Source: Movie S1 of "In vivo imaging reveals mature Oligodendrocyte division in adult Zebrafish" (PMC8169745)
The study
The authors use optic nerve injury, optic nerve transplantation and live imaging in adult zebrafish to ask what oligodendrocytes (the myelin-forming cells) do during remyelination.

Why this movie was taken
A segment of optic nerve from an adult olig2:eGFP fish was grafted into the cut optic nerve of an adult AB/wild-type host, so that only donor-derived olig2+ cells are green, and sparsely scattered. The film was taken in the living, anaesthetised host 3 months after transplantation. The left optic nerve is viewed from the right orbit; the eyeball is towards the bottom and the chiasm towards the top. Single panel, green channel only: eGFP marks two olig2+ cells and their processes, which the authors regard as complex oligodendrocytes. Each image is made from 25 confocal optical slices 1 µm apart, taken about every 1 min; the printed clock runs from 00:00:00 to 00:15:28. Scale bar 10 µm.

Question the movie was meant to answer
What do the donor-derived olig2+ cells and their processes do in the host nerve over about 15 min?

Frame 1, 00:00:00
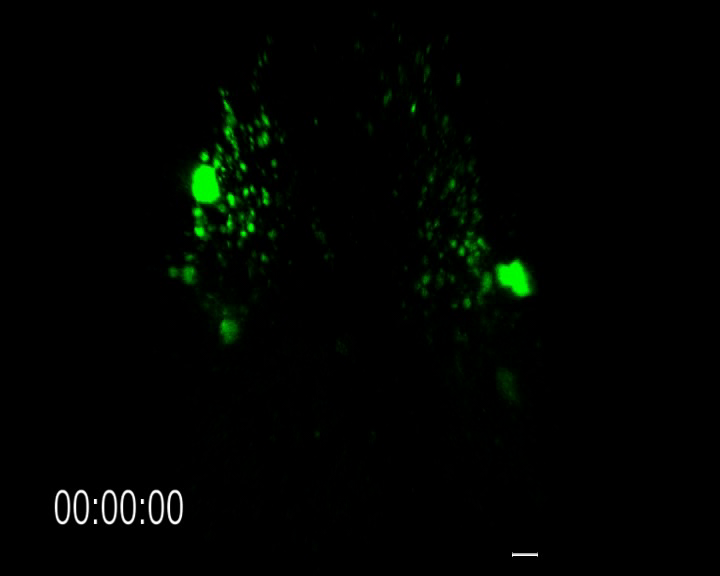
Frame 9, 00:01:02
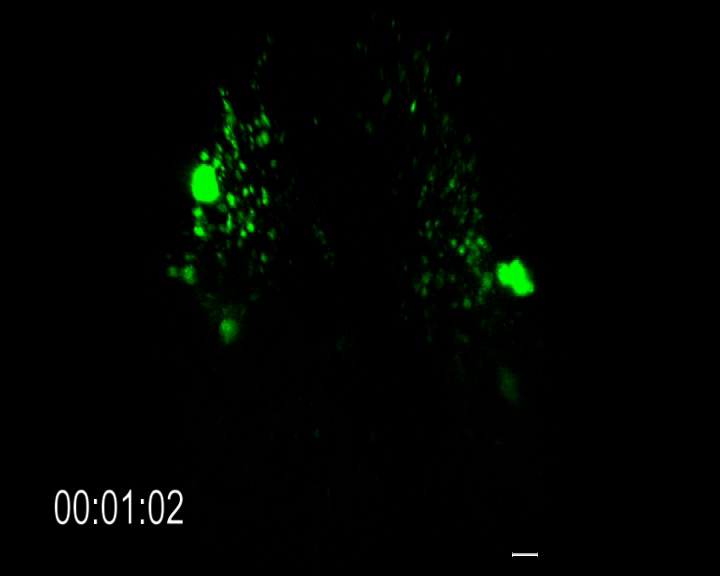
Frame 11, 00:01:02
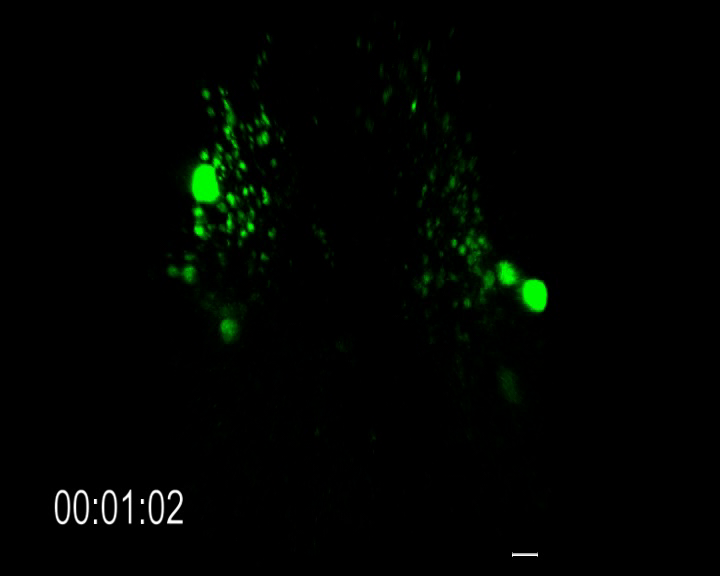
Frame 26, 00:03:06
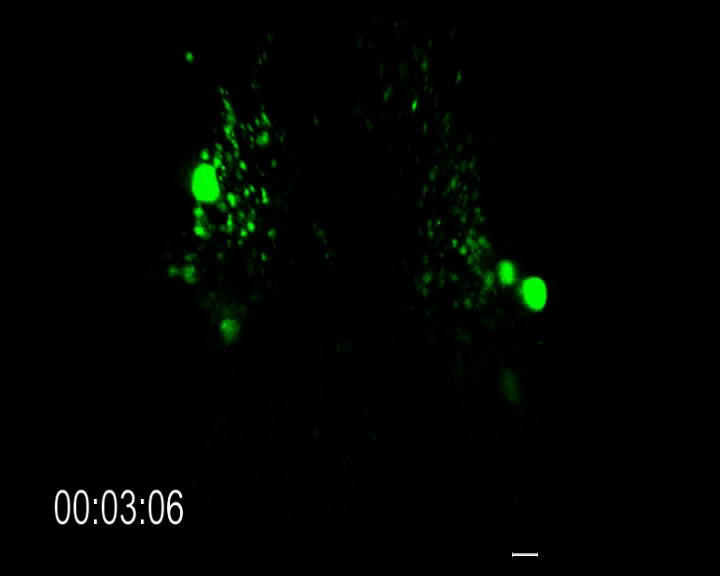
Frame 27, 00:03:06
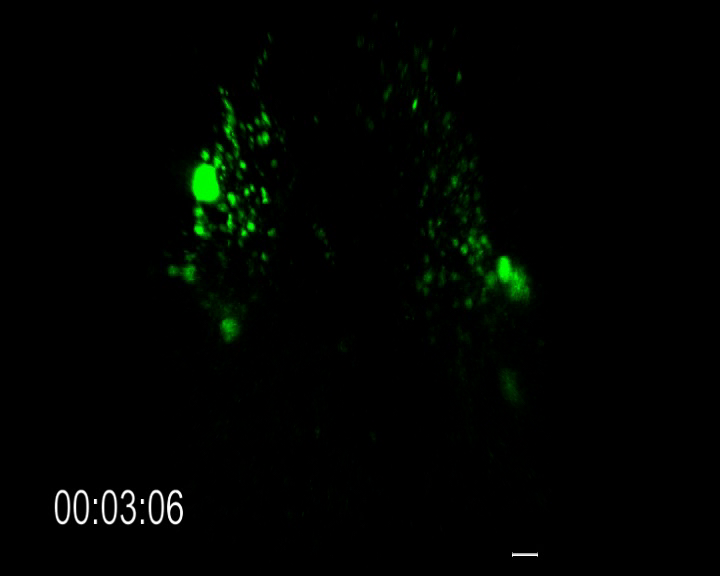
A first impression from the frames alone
A soma-sized olig2:eGFP body separates from a fixed one, moves about 8 µm in one stack, pauses, then vanishes in one stack. Seen: the two-lobed soma becomes a large saturated outer body and a smaller inner body joined by a faint bridge. The large body holds for about two stacks, then is gone, and a dim ragged patch lies nearer the inner body. Nearby arbor spots hardly move, so whole-nerve drift does not explain it. Known: mature oligodendrocyte somata are generally considered stationary, and several µm per minute is fast for glial soma movement. Inference: this could be a motile olig2+ precursor leaving a mature cell, a late daughter cell, or a soma tugged on a tether and recoiling. The background describes only two complex oligodendrocytes and does not predict any of these.

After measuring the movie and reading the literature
Published cell split may not be a division
In one film of a grafted fish optic nerve, a bright green cell body pulls away from another that nearly stays put, pauses, then slips back past it and fades; the paper already shows this and calls it division of a mature oligodendrocyte, but the film cannot tell a division from a separate cell moving off.

What cannot be settled comes first: whether one or two cells were present when filming began. Only clipped projections exist, with no nuclear or membrane label, and the test I could run was not decisive.

The event itself is real, and it is one event in one of two donor cells in Movie S1. A two-lobed saturated soma becomes, in one stack, two bodies 12-13 um apart, joined by a faint bridge. The larger outer body has moved about 7-10 um and then holds for two stacks. Nearby arbor moves no more than 0.4 px at the jump, and the other soma does not move, so nerve drift is not the cause.

Two details of the first description change. The outer body loses its outline in one stack, but a haze remains, slides from lower right to upper left of the inner body and fades over several minutes. The inner body is nearly, not perfectly, stationary: it shifts up to about 2 um against the arbor when its neighbour is lost, which leaves room for a local tug.

This is the source paper's own headline result. Fig. 3 and the text report a split within one minute, a step to the right, movement into deeper tissue and loss of focus, and call it asymmetric division of a mature oligodendrocyte. Both other movies show a body parting from an olig2+ soma (2 of 2). The paper adds a soma with two nuclei at 5 days and a BrdU-labelled retinal cell, neither of them this cell.

Whether this one is a division is untested. For two pre-existing cells: the later inner body lies 89-100% inside the starting blob, two overlapping masks fit it somewhat better than one, and projected area rises by a quarter on parting. Against: that fit has more freedom, leaves 52-92 px unexplained and loses its advantage at the highest threshold; the undivided control soma is less convex than this blob at lower thresholds, so two lobes prove nothing. One pair in Movie S3 parts and touches again, so parting need not mean division, though a single pair shows only that.

I put an already separate motile cell at about 45%, division during filming at 30%, local tugging at 15%, and a phagocyte or dying cell at 10%. These weights are inference. The nearest paper opened besides the source, on NG2-glia in injured mouse cortex, shows migration and parting daughters over days. What is left as new is only doubt about a published interpretation; raw slices of the first two time points or a nuclear reporter would decide.

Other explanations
1. Division during filming, the authors' reading (about 30%). For: faint bridge; a clearer budding shape in S2; one 5-dpt olig2+ soma with two nuclei (Fig. 2a-c, fixed tissue); BrdU in a process-bearing retinal cell (Fig. 4f-i). Against: parting in one minute with no rounding seen beforehand, no nuclear marker in any live film; the supporting cells are not this cell, and two close nuclei may also be two cells.
2. Tethered or locally displaced soma, or motion during a stack (about 15%). For: one-stack jumps, return towards the start, and the inner body itself shifts up to about 2 um when the outer one is lost. Against: neighbouring arbor moves <=0.4 px at the jump, the two held stacks agree, and the starting shape is not restored.
3. Host phagocyte carrying donor eGFP, or an extruded or dying cell (about 10%). For: round, fast, wild-type host. Against: very bright, smooth, no fragmentation. No marker excludes it.
4. Splice or display artefact: unlikely; the other soma and arbor are continuous and Fig. 3 shows the same sequence.

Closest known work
Nearest, opened: PMC8169745 (source), same event and frames; it claims asymmetric division. Left as new: only the doubt about that reading, the convexity and overlap test, and the measured inner-body shift. PMC8128074 (opened in passages): NG2-glia migrate and daughters move apart in injured mouse cortex; different species, tissue and time scale (days). Abstracts only, not opened: PMC8473979, zebrafish developmental OPC migration; PMC6104045, asymmetric division of OPCs, not of mature oligodendrocytes. No paper re-examining this claim came up in nine searches.

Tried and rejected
Whole-nerve drift at the jump; spliced or repeated frames. Intensity conservation, unusable because of clipping. Two-lobed shape as proof of two cells: rejected, since the undivided control soma is less convex at thresholds 100-150. Overlap fit: weakly favours two bodies, not decisive. 'Fixed' inner body: corrected to nearly stationary, up to about 2 um shift. 'Vanishes in one stack': replaced by loss of the sharp body plus a haze of several minutes. Two script failures and a misplaced crop were not used, except that a check located the bar rows.

